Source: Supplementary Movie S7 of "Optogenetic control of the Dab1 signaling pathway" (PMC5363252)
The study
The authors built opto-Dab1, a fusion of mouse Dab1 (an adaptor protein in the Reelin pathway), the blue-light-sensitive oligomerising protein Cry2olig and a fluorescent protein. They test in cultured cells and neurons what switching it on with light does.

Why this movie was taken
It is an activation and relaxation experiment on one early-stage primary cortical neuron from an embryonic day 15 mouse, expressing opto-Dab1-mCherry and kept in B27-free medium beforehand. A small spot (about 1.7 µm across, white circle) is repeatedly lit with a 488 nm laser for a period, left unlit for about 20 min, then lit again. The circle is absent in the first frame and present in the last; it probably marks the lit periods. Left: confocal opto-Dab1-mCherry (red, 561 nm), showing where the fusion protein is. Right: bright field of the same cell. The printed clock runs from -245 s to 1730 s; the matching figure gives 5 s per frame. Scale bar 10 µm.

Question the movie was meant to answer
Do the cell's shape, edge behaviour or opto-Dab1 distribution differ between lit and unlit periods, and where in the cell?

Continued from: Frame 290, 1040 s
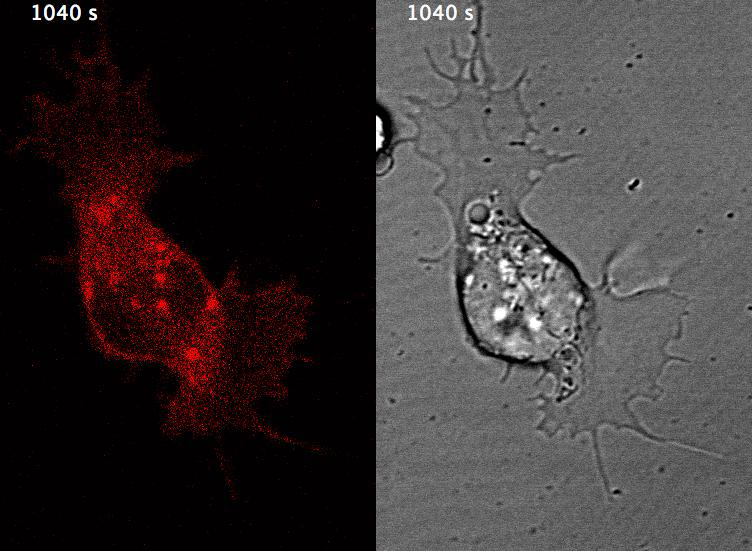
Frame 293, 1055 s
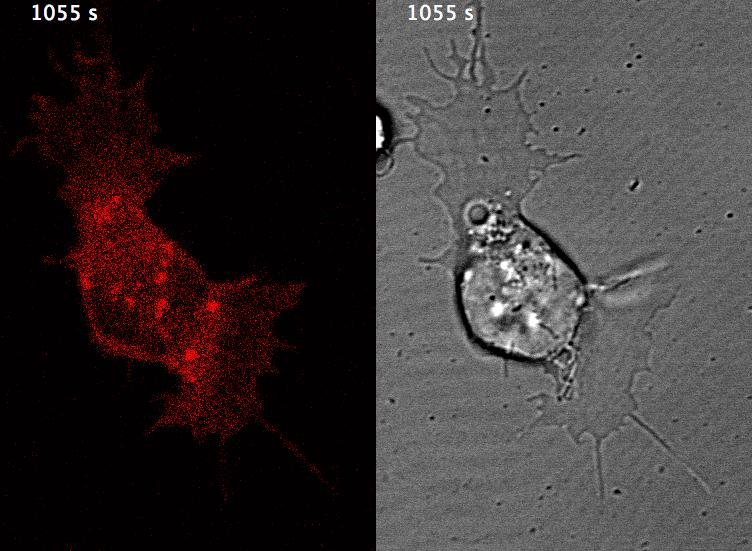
The unstimulated neuron now pulls back the tail veil it had just spread. The outer margin withdraws by roughly 2-3 µm in 15 s, mostly by 1050 s, and becomes scalloped between spikes, while the corner nearest the curled fold stays extended. Such uneven withdrawal suggests that a few points stay anchored as unsupported membrane is drawn in. The fold narrows from an open loop into a raised, blurred strip sweeping out from the cell body. This supports my reading of poorly attached membrane lifting off, probably with actomyosin contraction, since the pace seems fast for typical retrograde actin flow alone.

The outer tail filopodium appears shorter at 1045 s, then reappears straight, long and swung toward its neighbour. It probably pivoted partly out of focus rather than shrinking and regrowing; the neighbour hardly moves.

Opto-Dab1 stays diffuse in the shrinking veil, the main puncta persist, and the vacuole and broad lamella hold position, so this retraction is a local tail event within the dark baseline.

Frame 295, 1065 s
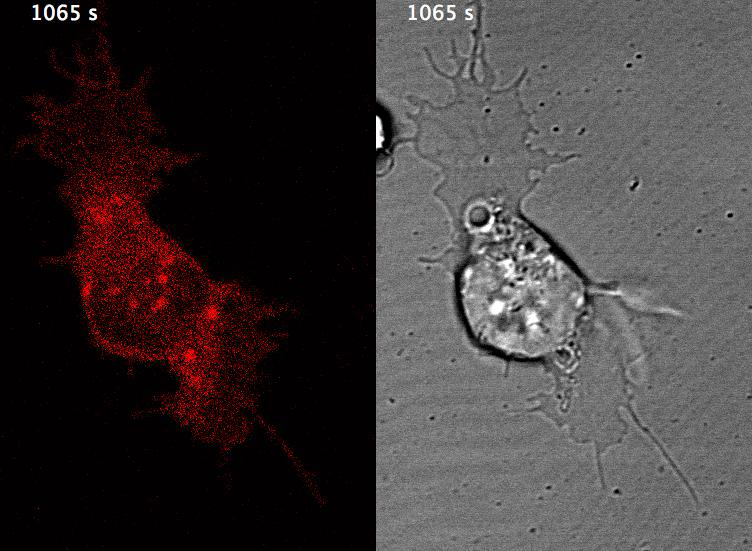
The neuron's tail veil now peels further off the substrate, losing the corner that had stayed extended at 1055 s. The raised strip swings from pointing away from the tail to lying across toward it, roughly level at 1060 s and tilted tailward by 1065 s. Over the same 10 s the sharp outer margin gives way to a blurred, curved ridge running toward the outer filopodium, while the opto-Dab1-filled sheet splits into fingers with gaps between them. The lost corner was therefore probably only a temporary hold. Failing adhesion plus actomyosin tension, with the free membrane folding back, would explain this speed; some apparent loss is membrane leaving the focal plane.

The outer filopodium stays long and straight but swings slightly toward its neighbour, suggesting a stiff actin bundle outlasting the sheet at its base.

Opto-Dab1 forms no new patch, and the main puncta persist. The broad lamella and vacuole barely move, so this retraction remains local and independent of visible clustering.

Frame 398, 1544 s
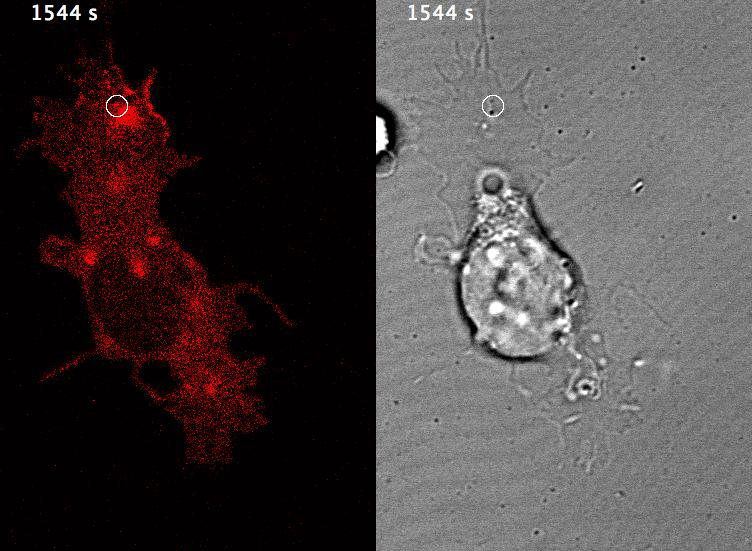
The neuron has again gathered opto-Dab1 into a patch beside the marked spot in its broad lamella, so the local clustering is repeatable after dark recovery. Signal at the spot begins to rise within about 15 s of the marker's return at 1493 s and has tripled by 1544 s, consistent with renewed Cry2olig oligomerisation trapping arriving protein. Nearby, the flank bay has filled with a thin, opto-Dab1-rimmed margin about 1 µm beyond the old edge, probably a local lamellar ruffle.

The organelles do not show the same repeat. The vacuole does lie about 3 µm closer to the lamella than at 1065 s, but it got there in the dark: between 1240 and 1245 s the vacuole, cell body and tail all change abruptly, the vacuole by nearly 5 µm. That is too much for 5 s, so the recording probably paused or refocused, with no opto-Dab1 patch on either side. The vacuole then slips back about 1 µm by 1490 s and hardly moves on relighting.

The tail begins to shrink, losing roughly a fifth of its visible area since 1490 s and its longest filopodia, although a sheet and a ring-like organelle cluster remain. A flank spike beside the nucleus has become a restless fold, so remote edges stay active.

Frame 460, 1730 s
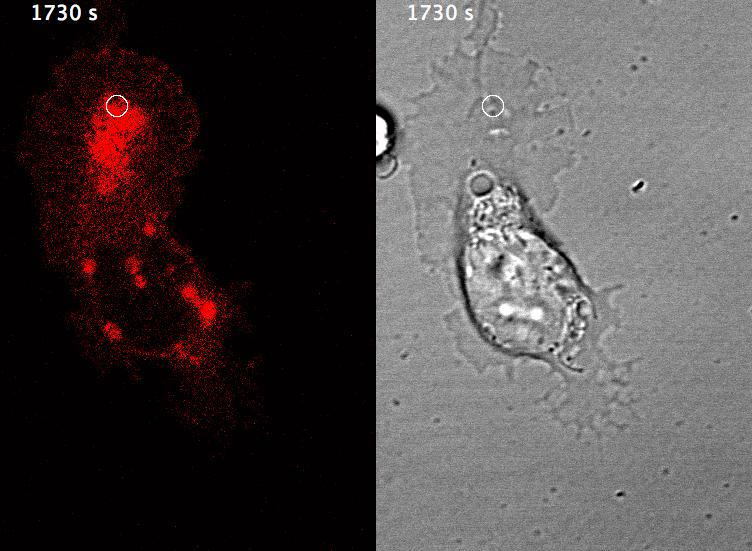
The neuron now answers the second lit period fully, building a broad fan of lamella around the spot while pulling in its tail. Opto-Dab1's patch has grown to about 8 µm long, almost entirely toward the cell body, its rear moving at roughly 2 µm/min before merging with the concentration beside the vacuole. Diffuse protein has faded from the tail while whole-cell signal stays nearly constant, so oligomers probably keep trapping a shared pool. The leading edge reaches about 3 µm beyond its unlit margin, and membrane fills the bays and spreads beside the neck well beyond the patch, suggesting that clustered Dab1 promotes branched-actin growth through diffusible effectors.

The long rear filopodia are gone, the tail has lost about a third of its visible area since 1544 s, and its organelle cluster now lies against the nucleus. The vacuole does not advance; it slips back about half a micrometre, so spreading does not require organelles to follow.

Puncta along the nuclear margin brighten, but similar puncta occur without light, so they are weak evidence for distant clustering. From 1706 s the overall shape is nearly steady, though one nuclear punctum separates into two. Reversal and repetition strongly support a light effect, but this movie lacks a control for blue light without Dab1.

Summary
Reelin normally clusters Dab1 through its receptors; opto-Dab1 replaces that step with blue-light oligomerisation by Cry2olig. Before stimulation (-245 to 0 s), the neuron reshapes its tail spontaneously while its broad lamella stays quiet. Once lit, opto-Dab1 rises at the spot within about 10 s and doubles by 24 s, then the patch extends toward the cell body. Whole-cell signal stays nearly constant, so a shared pool moves. The edge near the spot gains 2-3 µm by about 105 s, falls back near 150 s, then advances again as membrane fills the bays. The vacuole and organelles move toward the spot, and the tail shrinks to about half its area.

After light ends near 240-245 s, the edge still reaches 3-4 µm at 350-395 s and pulses until about 645 s. The patch loses half its excess in about 4 min and reaches its pre-light level near 690 s. The lamella then stays at its original margin while the tail regrows and remodels. Between 1240 and 1245 s the cell changes abruptly, probably across a pause or refocus. Relighting from 1493 s rebuilds patch and fan by 1730 s and shrinks the tail again. Dab1 clustering probably promotes actin-driven spreading through Src-family signalling, but neither was measured here.

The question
Yes. In lit periods opto-Dab1 concentrates at and behind the spot, the broad lamella spreads around it and the tail shrinks (114, 240, 1544, 1730 s). In the dark, opto-Dab1 disperses from the lamella, which regains its bays and filopodia, and the tail regrows (780-1065 s). The change is not immediate: patch and fan persist at 300 s. Repetition makes the response clear in this cell. The tail link is fairly strong despite spontaneous remodelling, because in both lit periods the tail falls below every pre-light value and every value after dark recovery. Organelle movement is weaker: it follows the first illumination but not the second. The movie only partly answers cause, with one neuron and no internal control. In the authors' COS7 movie of opto-Dab1 5F, signal at the spot triples while the nearby cell area stays within about 2%, suggesting that clustering without the mutated sites is insufficient, though in another cell type.

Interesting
First, the edge advances in pulses and peaks about 100-150 s after light ends. The last pulses end while a weak residue of the patch remains, so lingering oligomers could explain them without any separate memory, although excitable actin is also possible. The pulses are clear near the spot; their cause is unknown. Image F-actin and PI3K or Rac reporters with the patch, and inhibit Src-family kinases.

Second, the patch grows mainly toward the cell body, its rear boundary moving at a little over 1 µm/min in the first lit period and about 2 µm/min in the second, and its centre slides rearward after light ends. Clusters may ride retrograde actin flow, although trapping of protein arriving from the cell body could look similar during light. I am moderately sure. Track single clusters with actin speckles, with and without myosin II inhibition.

Third, puncta over and around the nucleus appear before any light, persist through the dark period and brighten in only one lit period. They are probably aggregates or protein on organelles rather than escaped clusters. In other cells, light-induced Cry2olig clusters gather at nuclear speckles [PMC5482817], but here light is not needed. Presence before light is sure, identity unknown. Use photobleaching recovery, organelle and speckle markers, and Cry2olig alone.

